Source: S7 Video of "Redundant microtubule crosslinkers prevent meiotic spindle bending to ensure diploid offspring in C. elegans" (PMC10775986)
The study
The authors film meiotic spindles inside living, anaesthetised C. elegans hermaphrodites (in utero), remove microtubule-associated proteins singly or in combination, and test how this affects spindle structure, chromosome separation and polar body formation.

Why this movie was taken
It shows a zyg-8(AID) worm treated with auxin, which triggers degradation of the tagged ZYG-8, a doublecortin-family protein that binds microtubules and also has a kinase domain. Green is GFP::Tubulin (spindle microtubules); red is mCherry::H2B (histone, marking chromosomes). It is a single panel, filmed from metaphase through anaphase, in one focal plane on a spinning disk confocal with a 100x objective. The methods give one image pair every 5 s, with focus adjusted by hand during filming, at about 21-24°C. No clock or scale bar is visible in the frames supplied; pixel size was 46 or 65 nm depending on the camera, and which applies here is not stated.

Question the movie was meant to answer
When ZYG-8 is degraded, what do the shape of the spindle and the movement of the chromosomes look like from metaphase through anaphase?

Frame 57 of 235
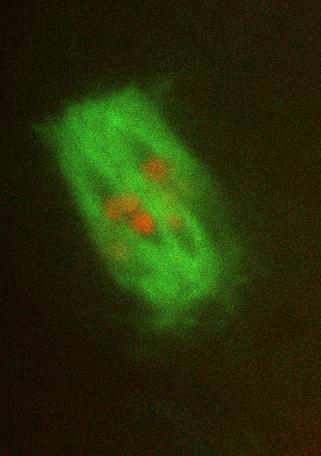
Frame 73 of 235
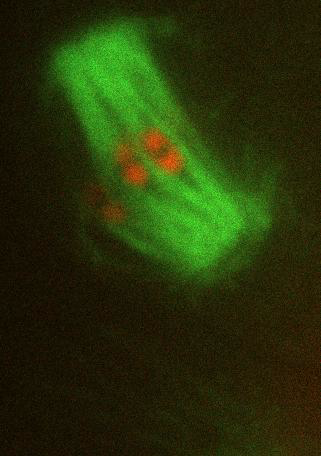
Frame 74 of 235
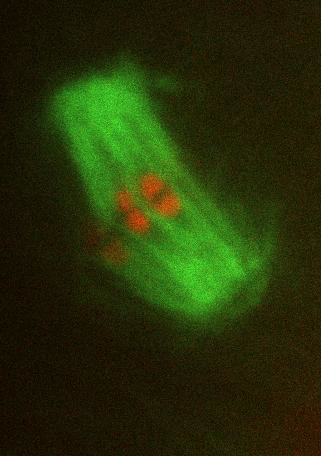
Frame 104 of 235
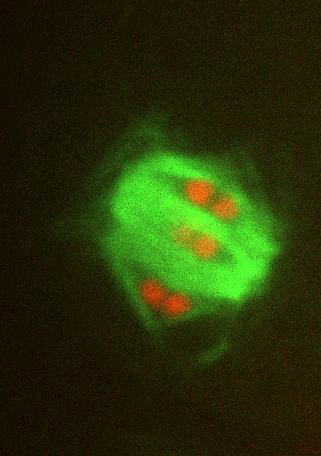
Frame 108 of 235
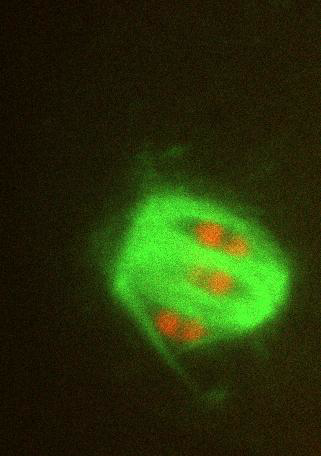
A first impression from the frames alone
Metaphase spindle overelongates while paired chromosomes stay joined. Seen: the tubulin array becomes much longer and narrower than at the start, yet the two lobes of each sharp chromosome pair keep their spacing, so this is not anaphase B. Established: wild-type spindles shorten before anaphase, and independent ZYG-8 depletion is reported to give overlong, bent spindles (notes, PMC11398696). Inference: outward sliding is unbalanced while cohesion still holds. Unchanged lobe spacing suggests the extra outward force is carried by bundles passing the chromosomes and is not transmitted strongly to the homologs.

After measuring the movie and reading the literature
Spindle overstretches while chromosome pairs stay together
In one worm egg lacking the microtubule protein ZYG-8, the division spindle grew about 44% longer and thinner while its paired chromosomes kept about the same spacing, then bent and shrank before the pairs separated; a later paper had already reported such overlong, bent spindles.

What could not be tested comes first: there is one spindle, one focal plane, no matched untreated metaphase movie and no bleach marks. The lengthening can be measured here; its cause cannot.

A C. elegans oocyte spindle normally holds about 8 um in metaphase, then shortens before its homologous chromosomes part (source Methods). In this ZYG-8-depleted oocyte it first grew, from about frame 16, faster after frame 57, peaking at frame 76. Its contour rose from 191 to 275 px, about 44%, while mean width fell from 119 to 94 px. At the likely 46 nm pixel that is about 8.8 to 12.7 um. It then bent with the chromosomes on the outside, shrank to 174 px by frames 98-125, and only then separated its chromosomes.

The two lobes of the sharp chromosome pairs kept their distance: 27.8 px early and 27.7 px late, ratio 0.995, interval 0.95 to 1.05. Other matching settings give ratios from 0.998 to 1.07. The separated rows later stand 43-53 px apart, so true separation would have been seen. If the spindle had merely rolled into the focal plane, the pairs should have appeared about 40 px apart. One result limits the claim: late pairs have one lobe less in focus (brightness ratio 0.82 early, 0.55 late), so a small stretch into depth could be missed. The observation is confirmed, with an earlier onset than first noted.

The interpretation is only partly supported. An independent paper (PMC11398696) reports overlong, bent spindles after ZYG-8 loss, immediate elongation in 10/10 metaphase-arrested oocytes, and excess outward force on monopolar spindles that depends on BMK-1. It also finds that spindles lengthen without functional BMK-1 and that tubulin turnover slows several fold. Sliding is therefore one candidate among two. A volume proxy from this movie wanders by up to a quarter and does not decide.

The idea that force bypasses the chromosomes is compatible but untested. Control bivalents stretch only from about 150 to 50 s before anaphase (PMC10329006); this spindle peaks about 270 s before separation, and stiff cohesion would look the same.

The source paper calls these spindles rectangular or broken, shows a long example with joined pairs in Fig 6B, and plots length only at anaphase B onset; Figs 4, 5 and 7 add no metaphase length. None of four other movies repeats the event exactly; S8 shows a related broken array. The main finding is already in print. What remains is one quantified time course.

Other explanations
1. TILT (spindle rolls into the plane). Against: tilt large enough to hide a 1.44-fold length would raise in-plane spacing from 27.8 to about 40 px if pairs lie along the axis; it stayed 27-28. Lobes are better matched in focus early (0.82) than late (0.55), the opposite of what rolling into the plane predicts. About 4%.

2. EARLY ANAPHASE B. Against: spacing is flat, elongation reverses, rows are 43-53 px apart only later. Under 2%.

3. MASK, BENDING OR BRIGHTNESS ARTEFACT. Against: three thresholds agree, contour is close to chord, no saturation. Under 3%.

4. SLOWER TURNOVER OR POLYMER GROWTH rather than sliding. For: slower tubulin recovery in PMC11398696. My volume proxy L x W^2 does not decide: 2.71, 2.92, 2.84, 2.66, 2.44 and then 2.16 million px^3. Not excluded.

5. FORCE CARRIED BY BUNDLES THAT BYPASS CHROMOSOMES (the reader's inference). Compatible, not tested. Stiff cohesion, or end-on pulling not yet begun, gives the same result: control bivalents stretch from about 150 to 50 s before anaphase (PMC10329006), whereas the peak here is about 270 s before frame 130 at 5 s per frame. About 30%.

6. CORTICAL PULLING OR WORM MOVEMENT. The spindle drifts and turns, but lengthening is smooth over 6 min. About 10% contribution; not excluded for the bend.

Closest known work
PMC11398696 (opened) is nearest: same protein and degron approach; overlong and bent spindles quantified; live elongation in metaphase-arrested oocytes (10/10 videos), where anaphase is blocked; bending in unarrested oocytes (5/5); BMK-1-dependent outward force on monopolar spindles; slower tubulin turnover. Left as new: a length time course in one unarrested oocyte followed to segregation, with in-plane homolog spacing; that paper says its unarrested auxin movies did not reach segregation, and the passages I read give no spacing.
PMC10329006 (opened): bivalent stretching 150-50 s before anaphase in controls, Ndc80-dependent; no ZYG-8.
PMC8963883 (opened): motor balance in oocyte spindles; PMC11398696 cites earlier work for elongation after acute dynein loss. No ZYG-8.
PMC10690225 (preprint of PMC11398696), PMC12475937 (longer spindle without kinesin-1) and PMC11364988 (DLGR-1 regulates spindle length): search results only, not opened.

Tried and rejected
Tilt, early anaphase, bending and threshold artefacts were tested and rejected. The first pair matcher (cap 60 px) merged different bivalents in frames 36-72 (SD 11-13 px) and crashed; repeated with a 42 px cap and a cap sweep. My earlier idea that volume stays constant is withdrawn: L x W^2 ranges from 2.16 to 2.92 million px^3. The dip in spacing during recoil (24.5 px, frames 91-97) may be relaxation or tilt, so it is not claimed. S1, S6 and S9 gave no steady control metaphase.

